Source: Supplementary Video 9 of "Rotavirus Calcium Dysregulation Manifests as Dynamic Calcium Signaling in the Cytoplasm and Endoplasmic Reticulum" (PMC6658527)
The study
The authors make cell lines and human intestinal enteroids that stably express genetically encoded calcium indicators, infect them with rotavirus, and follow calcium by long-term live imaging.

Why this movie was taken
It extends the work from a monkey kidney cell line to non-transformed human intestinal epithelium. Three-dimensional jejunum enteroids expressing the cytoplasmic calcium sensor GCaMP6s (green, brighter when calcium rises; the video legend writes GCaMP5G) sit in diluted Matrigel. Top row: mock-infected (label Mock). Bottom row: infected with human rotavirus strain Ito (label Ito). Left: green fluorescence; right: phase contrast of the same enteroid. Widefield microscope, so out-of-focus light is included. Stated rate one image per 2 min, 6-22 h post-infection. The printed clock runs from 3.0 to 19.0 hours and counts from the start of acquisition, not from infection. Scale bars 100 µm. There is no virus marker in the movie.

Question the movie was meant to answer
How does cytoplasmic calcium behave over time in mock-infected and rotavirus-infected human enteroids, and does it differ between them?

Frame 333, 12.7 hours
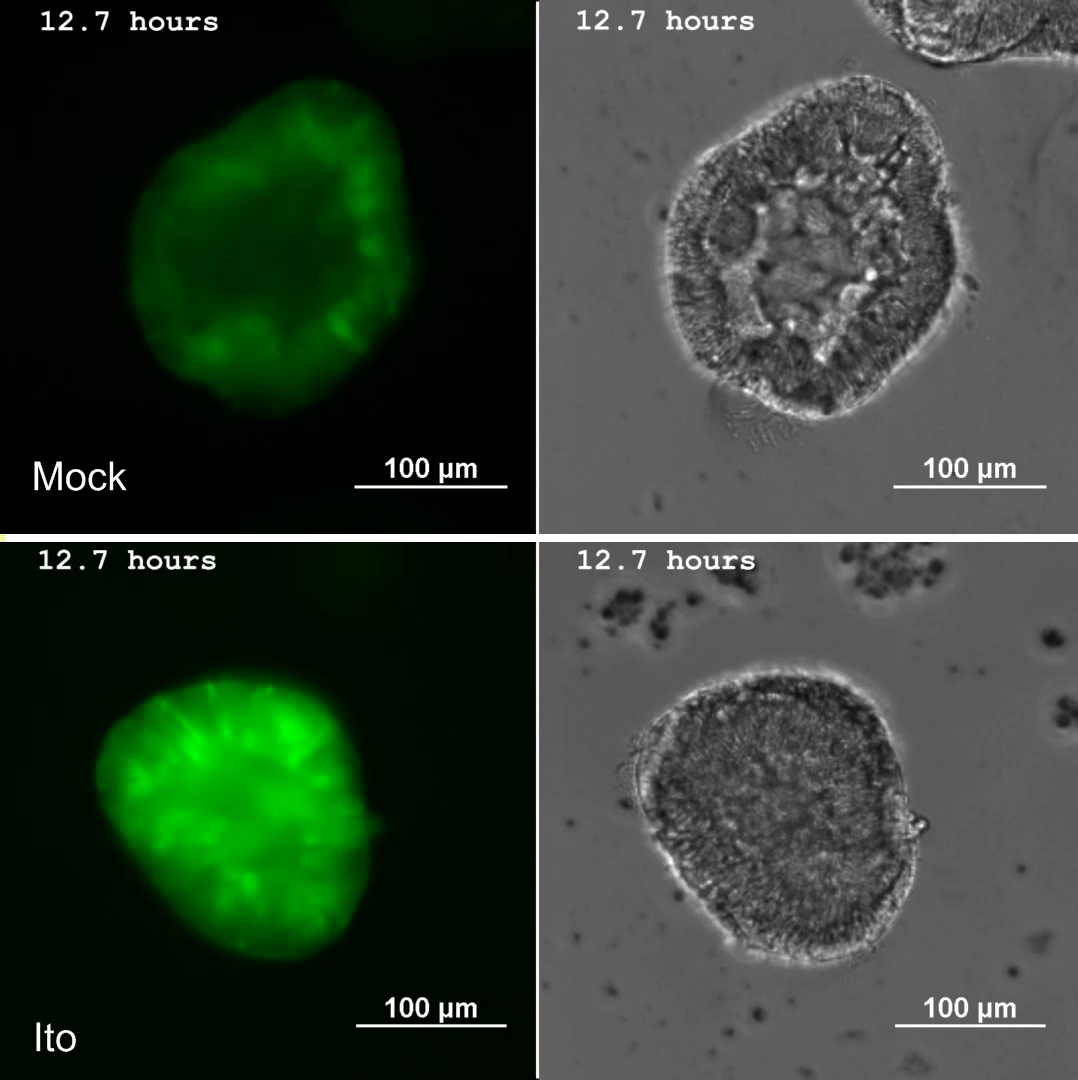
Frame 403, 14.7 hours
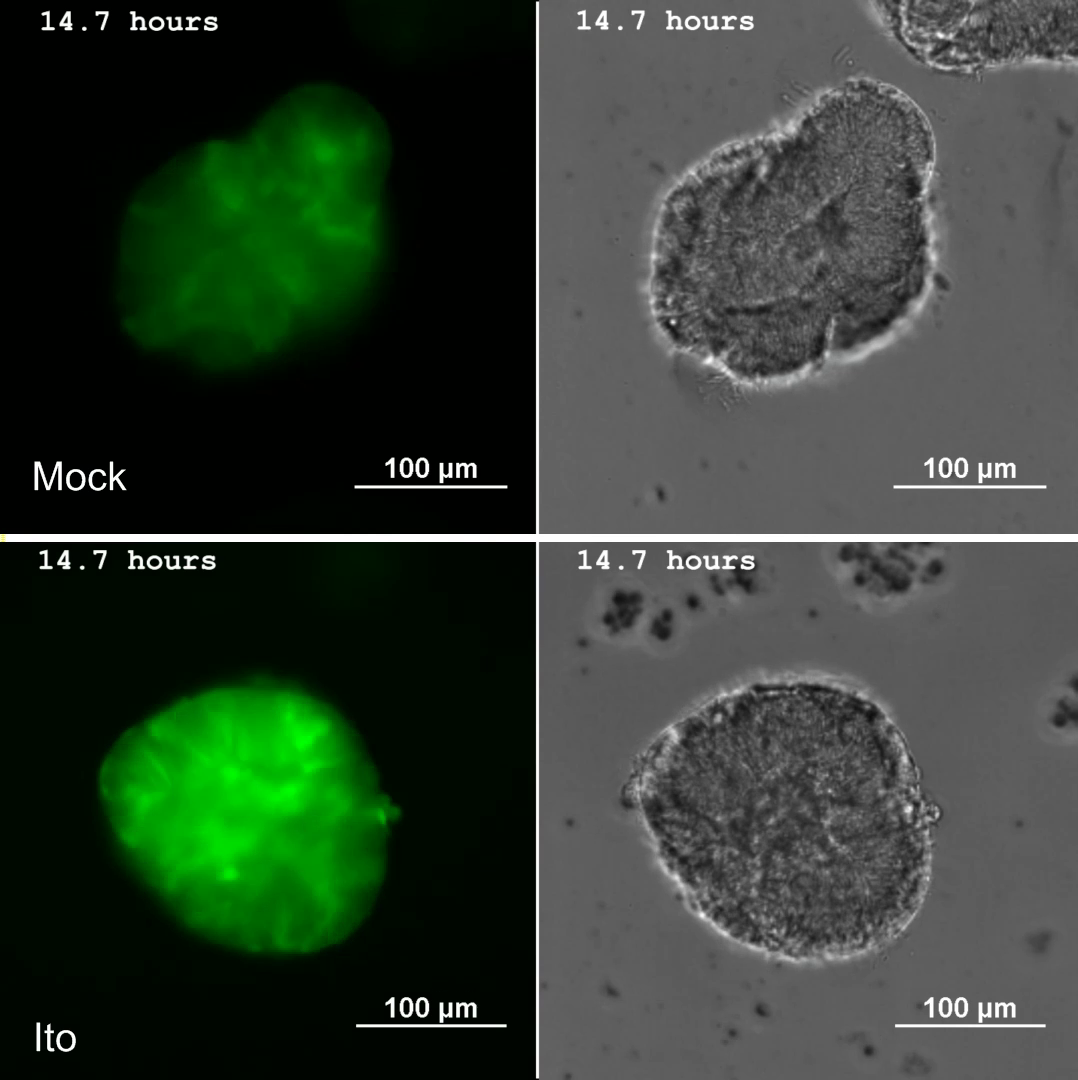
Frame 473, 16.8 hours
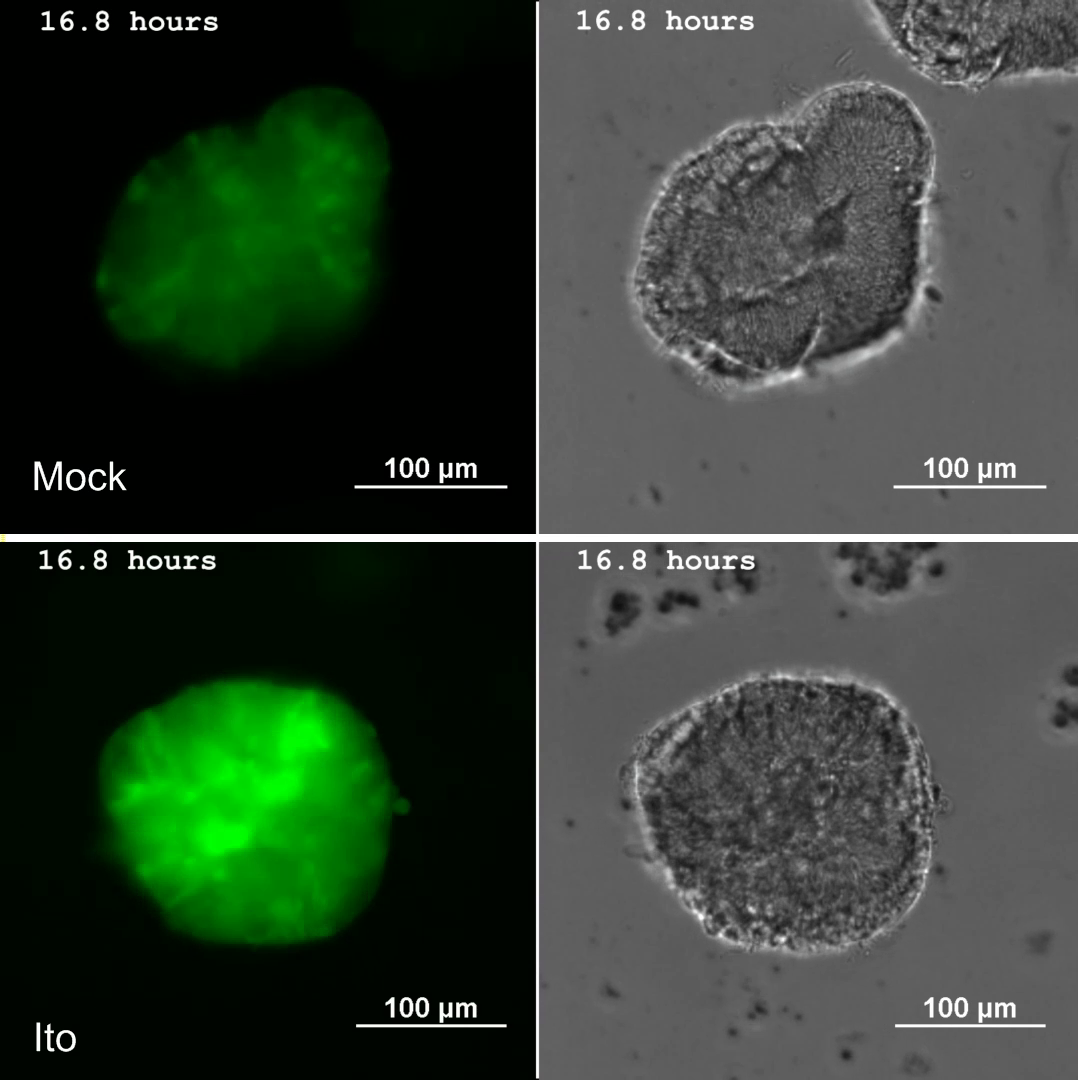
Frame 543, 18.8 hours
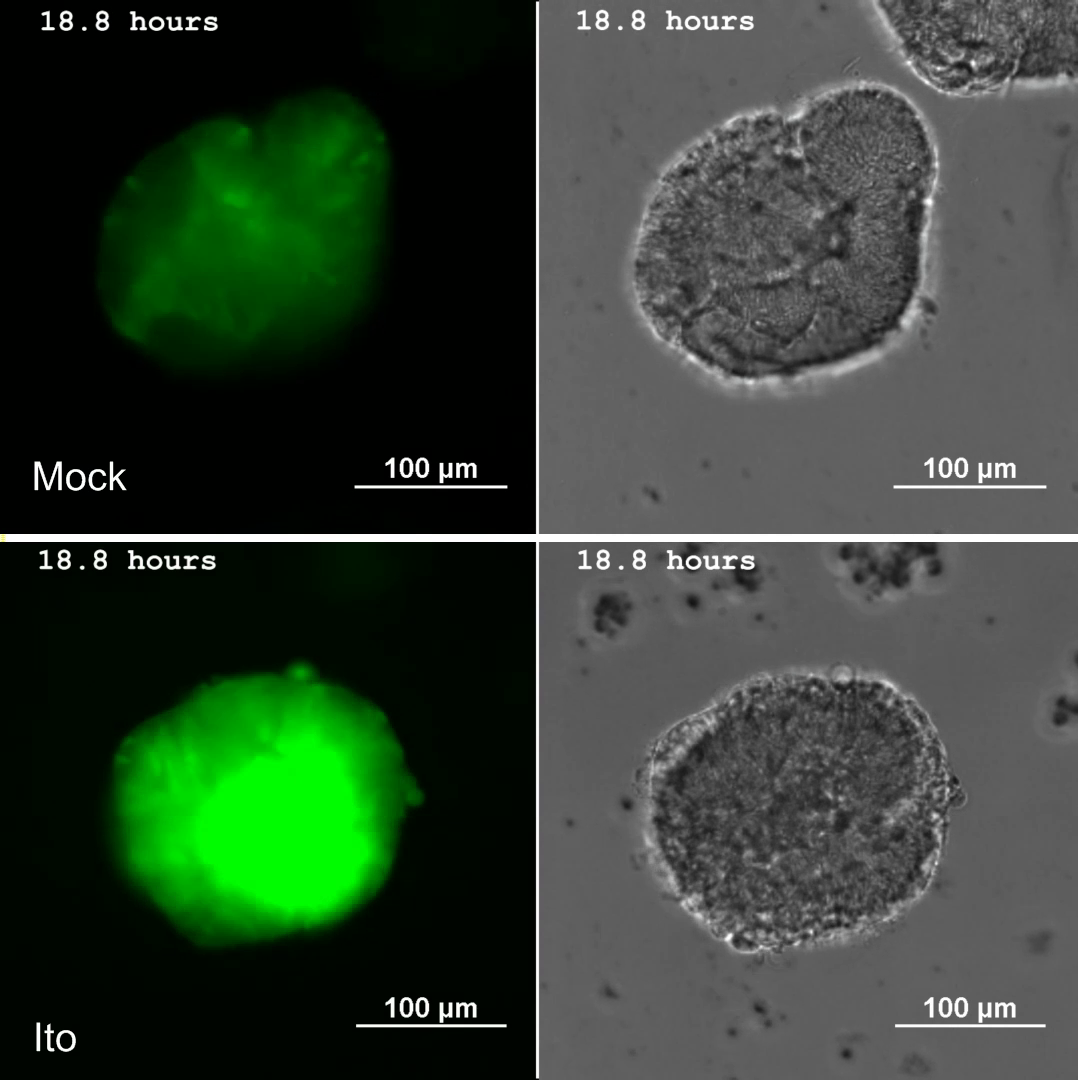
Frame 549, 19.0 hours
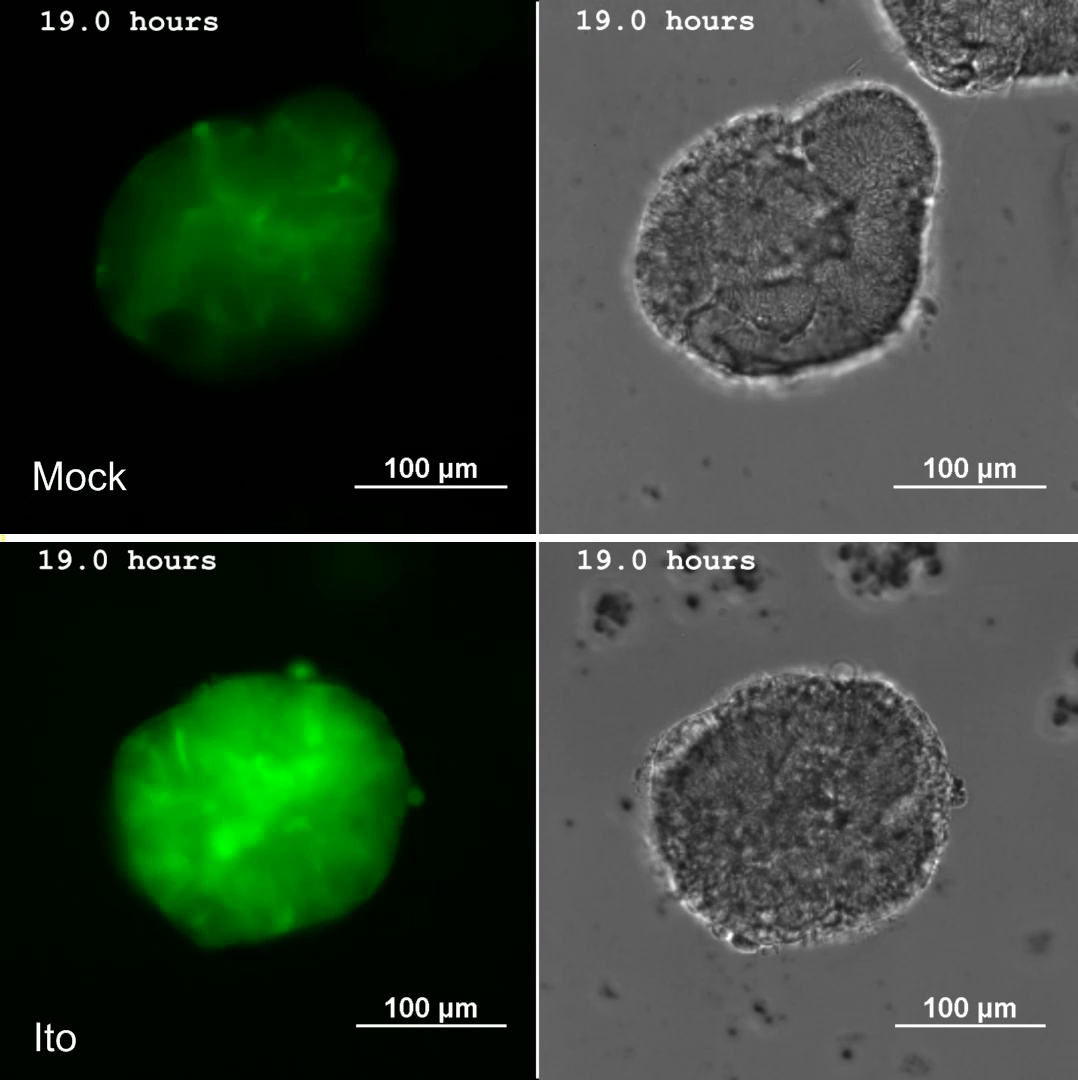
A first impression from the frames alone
Abrupt late increase in flare frequency. Seen (earlier notes): two large flares in the two hours before 16.8 h, then about fifteen in the next two, although the tissue had already been compact for about four hours. The change looks like a threshold rather than gradual growth. Inference: a second round of infection may add source cells, extracellular nucleotide may build up, or receptors or stores may become sensitised. Collapse alone is a poor explanation, because flares stayed sparse for hours after closure and the collapsed mock shows none.

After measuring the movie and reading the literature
Infected gut organoid's calcium flares become frequent late
In one rotavirus-infected mini-gut, large calcium flares rose late from 2 in two hours to 23 in just over two hours (15 by a stricter count); the paper already plots dense late flaring in other enteroids, and why it happens is untested.

The causal tests this finding needs, blocking secondary infection, washing out agonist, or a virus reporter, cannot be run on this movie, and its generality rests on one infected enteroid.

Rotavirus-infected gut epithelium shows brief, large calcium flares, now known as intercellular calcium waves driven by ADP and P2Y1. The first reader claimed their frequency jumps near 16.8 h on the clock. The rise is there: 2 flares in the two hours before, 23 flare frames in the following 2.2 h, or 15 with a stricter size cut. Mock, which also collapses, has none of that size late on. The flares are local bright patches, not lamp flicker or display scaling. Their size does not grow.

Is it a threshold? The best change point is always frame 474-484 and the rate afterwards is flat. A step beats exponential growth when every flare frame counts separately, in two of three detector settings. But if flares one to three frames apart are merged as possibly one event, that advantage fades and is lost. So an abrupt rise is the best description here, while fast smooth growth is not excluded.

Where do the flares arise? In the compact phase before the jump, 5 of 6 sit within 30 µm of one spot; afterwards 7 of 24 do (p=0.026). This suggests new source cells, but it fails at 50-60 µm (p about 0.36) and rests on six early events. The old spot may also fire about three times more often (p=0.06), which fits general sensitisation.

Second-round infection fits the clock, about 19.8 hours after infection, against 14-18 h in MA104 cells. There, though, spread is local and needs trypsin; here a site 115 µm away fires within minutes and no trypsin is listed in the imaging medium. Slow first-round cells, sensitisation and late damage remain live. Compaction is unlikely, since area was near constant from about frame 350.

The main part is not new. Fig. 10E plots three other infected enteroids, all with dense late spiking, abrupt to the eye in two, at different times, and the Discussion says events increased in frequency and magnitude. The enteroid monolayer movie and the Fig. 11F monolayer traces show no late step, so it is not general to infected enteroid tissue. What remains is a weak, testable hint: map flare origins with a virus reporter in many 3D enteroids.

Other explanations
1. Smooth acceleration or chance bunching rather than a threshold (about 35-40% as to shape; compatible with any cause). For: the advantage over exponential growth disappears when near-consecutive flares are merged; the source paper describes progressive increase. Against: best change point is always 474-484 and the rate afterwards is flat.
2. Tissue-wide sensitisation or accumulated nucleotide (about 30%). For: distant sites become active within about 20 min and the old locus fires about 3-fold more. Against: flares do not get larger or taller, but saturation hides height.
3. Late cell damage (about 15%). For: edge becomes granular, a bleb appears near frame 505. Against: no abrupt phase-contrast event at 474.
4. Compaction (under 5%). Area is near constant since about frame 350 (12,920-13,878 px) and the collapsed mock has no such flares.
5. Display, flicker or light dose (under 3%): local shapes, relative thresholds and mock argue against.

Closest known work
Nearest: PMC6658527 (source; opened): same assay, late dense spiking plotted in Fig. 10E and stated in words. Left as new: only a marginal hint, in one enteroid, that late flares arise at more sites.
PMC10790754 (opened in passages): rotavirus intercellular calcium waves need IP3R and P2Y1 and aid spread; cell lines; no step in rate in the passages read.
PMC11740935 (opened in passages): pulsed ADP release; wave frequency tracks NSP4 and strain, including Ito in human organoids; compares viruses, not time within one organoid in what I read.
PMC11854656 (opened in passages): second-round infection in MA104 at 14-18 hpi, local and trypsin-dependent; no flare counts.
PMC7891116 (opened in passages): commentary on Chang-Graham 2020 (Science), ADP waves including in jejunal enteroids. The Science paper was not available, so its time courses are unchecked.

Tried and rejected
First detector (sigma 1.5 px, threshold 1.2) was swamped by cell-scale twinkle in the mock rim. Paper-style whole-enteroid >5% count was too noisy on the 8-bit movie: 26 spikes in mock, 55 in Ito. Against the claim: clustering contrast disappears with the lumen-open phase included (p=0.69; compact phase p=0.07); locus test fails at 50-60 µm and step-versus-exponential fails once flares within 2-3 frames are merged; step p=0.051 at the 1.4 threshold; no late step in Video 10 or in Fig. 11F traces. My earlier statements that the step clearly beats growth and that recruitment is about 65% likely were too strong and are withdrawn.

